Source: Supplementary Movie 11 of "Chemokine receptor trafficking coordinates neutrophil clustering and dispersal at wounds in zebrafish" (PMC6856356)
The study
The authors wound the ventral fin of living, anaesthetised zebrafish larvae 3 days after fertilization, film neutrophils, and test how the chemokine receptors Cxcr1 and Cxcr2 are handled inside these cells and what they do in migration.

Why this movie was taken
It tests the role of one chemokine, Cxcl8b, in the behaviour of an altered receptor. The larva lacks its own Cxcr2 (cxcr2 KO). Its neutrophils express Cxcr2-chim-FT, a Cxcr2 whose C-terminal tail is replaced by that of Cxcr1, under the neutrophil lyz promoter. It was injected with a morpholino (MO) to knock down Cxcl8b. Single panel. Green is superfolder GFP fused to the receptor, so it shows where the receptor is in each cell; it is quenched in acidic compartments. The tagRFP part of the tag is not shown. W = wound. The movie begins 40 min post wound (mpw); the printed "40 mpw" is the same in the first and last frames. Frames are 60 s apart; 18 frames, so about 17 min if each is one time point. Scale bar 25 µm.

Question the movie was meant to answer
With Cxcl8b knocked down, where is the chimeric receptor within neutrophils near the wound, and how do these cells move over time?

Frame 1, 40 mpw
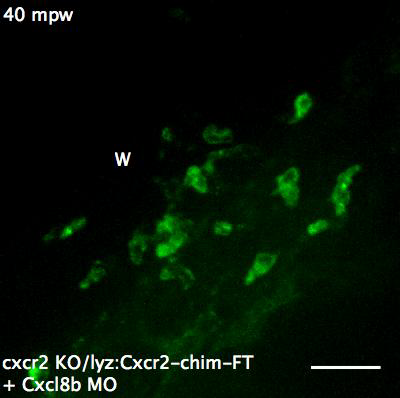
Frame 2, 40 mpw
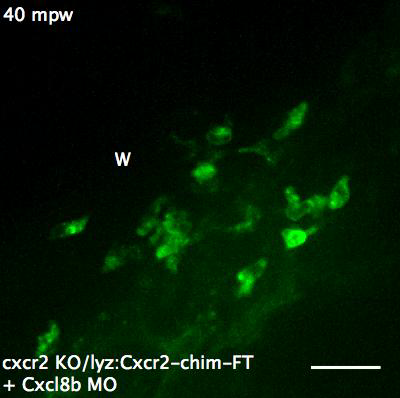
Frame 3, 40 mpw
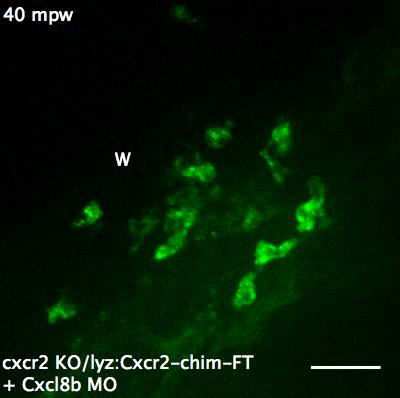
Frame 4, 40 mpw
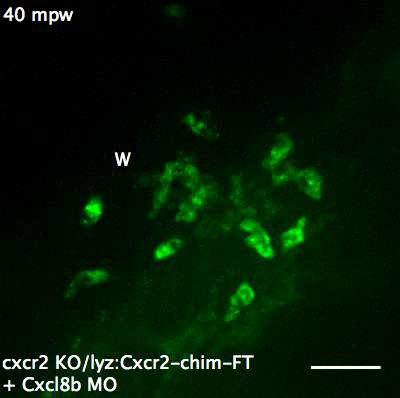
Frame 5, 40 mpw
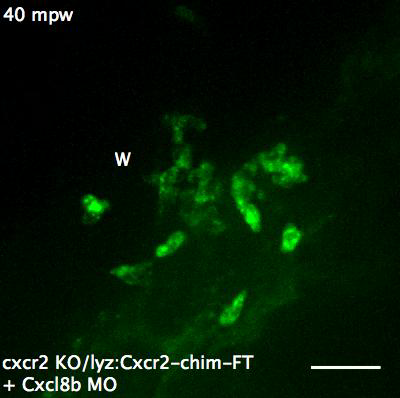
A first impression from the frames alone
A bright neutrophil position stays fixed for about 12 frames while its neighbours turn over. Seen: a bright elongated body occupies nearly the same spot, within a few µm by eye, in essentially every frame from 1 to 13. Cells around it gather, arch, scatter and regroup. Its brightest end keeps pointing the same way, and it briefly becomes a bright ball at frame 11 before reopening with a rim. The notes describe only transient contacts and no stable cluster, so they miss this persistent site. Inference: one neutrophil may be anchored there, for example while phagocytosing, held by a stable uropod or adhering to damaged tissue. Alternatively, successive cells may visit one local attractive site. Either would mean local retention can survive Cxcl8b knockdown in some cells while most keep moving. Identity through the crowded frames 1-3 and 6-8 is not certain.

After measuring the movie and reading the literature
One neutrophil stays put near a fish wound
Near a wound in one young zebrafish, one spot stayed filled for 13 frames (about 12 minutes), most likely by a single white blood cell whose lower end hardly moved while its neighbours came and went, a kind of pausing that is already known.

What cannot be tested comes first. One file, one larva and one projected channel cannot show why a cell stays, whether Cxcl8b matters, or, in the merged frames, that it is always the same cell.

What is seen is firm. Just behind the wound, at the lower end of the central neutrophil group, a bright elongated body keeps its lower-left end at one place. The edge stays within about 1 µm in 10 of frames 1-11. It withdraws about 2 µm at frames 12-13, and the spot empties at frame 14. So 'fixed for 13 frames' is slightly too long: fixed for 11, nearby for 13. The field does not drift, and the emptying excludes fixed background fluorescence. It is the only site of this kind in the movie: nowhere else stays filled for more than six frames, and random or blockwise shifting of frames almost never gives such a run.

Is it one cell? Probably, about 75%. In the 5 of 13 frames where the body stands apart, its total green signal spans 4.5 units; random sets of five other objects are this alike in 0.06% of draws. Nearby consecutive objects, likely the same cell, behave the same way (median difference 3.2 against 11.9). Against this, the body is merged with neighbours in the other 8 frames and dims at frame 7, so a swap of cells is possible. The held end could be a rear, an adhesion or a tissue edge; this is inference.

The biological claim is weaker. Stationary neutrophils occur elsewhere in the study. Without morpholino, the same chimera (Movie 10) has four sites occupied for more than 16 minutes: three isolated positions away from the wound and one in the growing wound cluster. The Cxcr2-FT panel of Movie 4 has two. The Cxcl8b-morpholino panel of Movie 5 has one possible partial repeat of six frames. The exact form has no clean repeat in 4 other movies. One staying cell is therefore no evidence for or against an effect of knockdown, which is not measured in this larva.

The paper uses the movie for receptor internalisation: Supplementary Fig. 11 shows the two arrowed cells and contrast in 20 cells. I found no mention of this cell. Stopping at zebrafish wounds is established for pioneer neutrophils (PMC8298094) and on contact with necrotic tissue (PMC7372224). This example is mostly elongated, short-lived and starts no swarm.

Verdict: a real pause, most likely by one neutrophil; a known kind of behaviour, n = 1, low interest.

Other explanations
1. Several cells in turn at one attractive or confining spot (about 20%). For: merged, dim frames 6-8; another bright body within about 3 µm of the spot at frame 18. Against: edge, angle and total signal return to the same values; no empty frame before 14.
2. Chance crossing in a dense area (about 3%). Against: jitter tests, which rule out only unrelated crossings, not one slow cell.
3. Fixed autofluorescence, drift or repeated frames (under 2%). Against: checks.
4. Pioneer of a swarm (under 10%, a version of the one-cell reading). For: non-motile, round at frame 11. Against: elongated in most frames; no lasting swarm; it leaves.
5. Dying cell (under 5%, also a version of the one-cell reading). Against: reshapes, reopens at frame 12, site empties. No death marker, so untested.

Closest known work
Nearest, PMC8298094 (opened, passages): at zebrafish wounds a 'pioneer' neutrophil stops, rounds and stays non-motile while others move. Same: one stationary neutrophil among motile ones. Different: here mostly elongated, leaves by frame 14, no swarm. What is left as new: only that one example occurs in a Cxcl8b-morphant, Cxcr2-chimera larva, with one end held.
PMC7372224 (opened, passages): neutrophils decelerate abruptly on contact with necrotic tissue or clustering neutrophils. Same: arrest at wounds. Different: necrosis and calcium not imaged here.
PMC6856356 (source, opened): chimera neutrophils fail to disperse; this cell not mentioned.
PMC3808352, PMC9630475 (not opened, abstracts only): uropod retraction defects; similar shape, different cause.
PMC5470028 (not opened, abstract only): Cxcl8b/Cxcr2 in neutrophil entry to the blood; not about stationary cells.

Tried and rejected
Drift or repeated frames, static autofluorescence and chance occupancy: rejected. Frame-order shuffling at threshold 70: p=0.17, uninformative because the spot is filled in most frames. First occupancy comparison between movies: threshold too loose, most panels saturated; replaced by a fixed top-1.3% threshold, which finds the stationary cells visible in the chimera panel (positive control). An edge hit at (2,56) in Movie 10, Cxcr2-WT, was not counted. In Movie 10, sites (199,182) and (173,210) are inside a growing cluster (components up to 424 µm²), so they are not single cells. Movie 12 was only used with the loose threshold and shows dense groups. Movie 5 legend gives 120 s but 7 min for 14 frames, so its durations are uncertain (6 frames = 3 or 12 min).

